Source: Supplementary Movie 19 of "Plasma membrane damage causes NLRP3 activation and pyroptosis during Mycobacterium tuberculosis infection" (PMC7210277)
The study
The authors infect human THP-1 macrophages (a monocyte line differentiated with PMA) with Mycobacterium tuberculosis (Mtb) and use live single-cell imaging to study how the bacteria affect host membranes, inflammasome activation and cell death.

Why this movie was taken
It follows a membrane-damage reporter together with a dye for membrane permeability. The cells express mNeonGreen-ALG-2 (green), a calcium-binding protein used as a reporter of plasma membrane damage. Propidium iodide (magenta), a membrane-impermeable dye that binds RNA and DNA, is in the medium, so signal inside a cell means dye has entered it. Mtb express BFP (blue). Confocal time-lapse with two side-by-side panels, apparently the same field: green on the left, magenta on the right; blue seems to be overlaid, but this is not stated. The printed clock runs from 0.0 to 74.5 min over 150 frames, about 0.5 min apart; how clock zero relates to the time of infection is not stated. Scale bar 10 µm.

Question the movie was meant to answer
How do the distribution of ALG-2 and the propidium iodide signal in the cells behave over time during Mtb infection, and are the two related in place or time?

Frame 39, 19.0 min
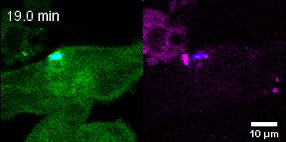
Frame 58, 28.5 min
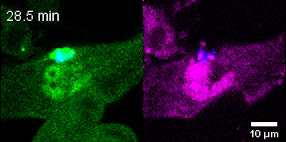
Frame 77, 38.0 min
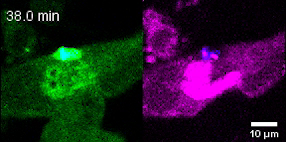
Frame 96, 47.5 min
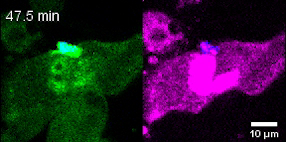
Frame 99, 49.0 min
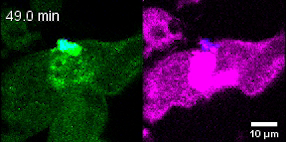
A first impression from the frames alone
Permeability fails in two separable stages: a leak on the Mtb side lasting about 30 min, then cell-wide failure within one 0.5 min interval. Seen: PI haze and then steep PI entry start beside the Mtb, and cytoplasmic PI climbs gradually while diffuse ALG-2 is largely kept. Between 49.0 and 49.5 min PI nears saturation across most of the cell, blebs appear and nuclear ALG-2 falls sharply. Known: PI (under 1 kDa) and tagged ALG-2 (about 50 kDa) report openings of different size, and gasdermin D pores and NINJ1 rupture can be separate steps. Inference: a long-lived local lesion is tolerated until a second, probably host-executed event opens the whole membrane. The first lesion may trigger it through potassium loss, calcium gain or swelling, but one cell cannot show cause. The sharpness of the second step argues against simple widening of the first hole, though it does not exclude it.

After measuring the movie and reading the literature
Slow leak beside bacteria, then sudden cell rupture
In the one cell filmed with dye, a macrophage touched by tuberculosis bacteria let a small dye seep in from the bacterial side for about half an hour while keeping most of its soluble reporter protein, then within about a minute flooded with dye and began losing the protein.

This rests on 1 of 1 cell filmed with both ALG-2 and propidium iodide; no test of cause or mechanism can be run on these files.

When Mtb touches this macrophage, ALG-2 gathers on the bacteria at 18.5 min and dye rises clearly from 19-20 min: first beneath the bacteria, then in the deeper nucleus, and at 21-21.5 min in the far cytoplasm. That order is what a leak on the bacterial side predicts, although a faint rise precedes the ALG-2 patch. For 20 min cytoplasmic dye climbs 2-4 units per minute while right-side ALG-2 is kept, 65 at 19.5 min and 78 at 40. The cell beneath takes up almost none.

The end looks different. A small rise at 49.0 min is followed by steps of +96 and +64 units in half a minute on the two sides; no earlier step exceeded 10. Dye shows no decline away from the bacteria at 49.5 min, blebs appear, and ALG-2 drains over minutes. The observation is confirmed, with the flood taking about 1 min rather than one frame.

Several results count against a clean two-stage story. Left-side dye entry quickens from 39.5 min. ALG-2 falls about 20% at 41-44 min while dye entry briefly speeds up, then both settle, though movement or focus may contribute. A neighbour with no visible Mtb contact also gains dye slowly, so the evidence for a bacterial leak is the place and timing of its start.

Other movies support the order only. In 2 of 2 (14, 20) an ALG-2 patch precedes loss of soluble protein: by about 25 min in Movie 20 and about 90 min in Movie 14, where the patch fades and returns. But of 4 patch-bearing cells followed, 1 does not lyse. Nigericin gives a speck and protein loss without a patch.

The best account is bacterial damage first and a distinct lysis later, probably pyroptosis. The paper already argues this chain: damage precedes ASC specks by a median of 1 h and lysis follows through gasdermin D. Its Fig. 6f stops 2 min after ALG-2 recruitment and Fig. 6g at 20 min; I found the flood in this cell only in the movie. Small-before-large permeability before sudden rupture is known in pyroptosis. What opened this cell, and whether the first lesion caused it, is untested; widening of the first hole is not excluded.

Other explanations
1. One Mtb hole that widens or tears (about 20%). FOR: lasting ALG-2 patch; left PI quickens from 39.5 min and protein dips at 41-44 min, before the flood; weak start at 49.0. AGAINST: near-even dye at both cell ends at 49.5, whereas the first leak took over a minute to cross. A large hole could fill the cell within 30 s, so not excluded.
2. Necrosis without inflammasome, by osmotic or mechanical rupture (about 20%). FOR: swelling, blebs, no ASC reporter here. AGAINST: pyroptosis is the commonest death in the first 24 h in this system; the single necrosis movie opened is far slower.
3. A third step, a brief whole-cell opening at 41-44 min held or repaired before rupture (about 12-15%, compatible with the main reading). FOR: ALG-2 down and PI up in the target while the cell beneath is flat. AGAINST: patch and nucleus shift, a cell appears at lower left, a lower-right box also dims 40 to 25, and the in-plane patch does not grow; focus change, movement or out-of-plane recruitment are possible.
4. Display artefact or saturation (<3%). Bystander PI and ALG-2 do not change at frame 100.
5. Nuclear PI spilling into cytoplasm as sole cause (<10%). FOR: a nuclear box falls from 244 to 132 by frame 102, though the cell also retracts there. AGAINST: Mtb-side box stays clipped, and ALG-2 leaves the cell.

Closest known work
Nearest opened: PMC7210277, the source. Same: local PI leak at Mtb, and in other cells ALG-2, then ASC speck, then lysis. Left as new: both stages of dye entry in one cell, with most ALG-2 kept in between. 
PMC6294780 (opened, passages): mouse macrophage pyroptosis; Ca2+ entry precedes PI by 6-15 min and dyes enter by size before sudden rupture and full protein permeability. Same small-before-large order; no bacterial contact lesion and shorter waits. 
PMC8557205 (opened, passages): Mtb macrophage death involves NLRP3 and gasdermin D; mitochondrial damage precedes membrane disruption; no local leak in the passages read. 
Abstracts only: PMC12547243, PMC9754625 (NINJ1 executes rupture after pores), PMC12501301 (ALIX-dependent gasdermin pore removal), PMC5319838 (Mtb aggregates kill macrophages).

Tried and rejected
Duplicate frames: none. Bleaching or gain: cell beneath constant, though a lower-right box dims 40 to 25 when a cell moves. Scan order at frame 100: rows rise together. Gradient from Mtb at the flood: none resolved; the same approach does show the first-stage spread. ALG-2 patch growth as cause of the 41-44 min dip: in-plane patch shrinks slightly. Cell-wide PI mask not used for the flood or the first minutes, because its rule changes at frame 100 and its area changes early; fixed boxes used. The search for a paper on extracellular Mtb aggregates killing macrophages did not return it, so such work outside this index is uncompared.

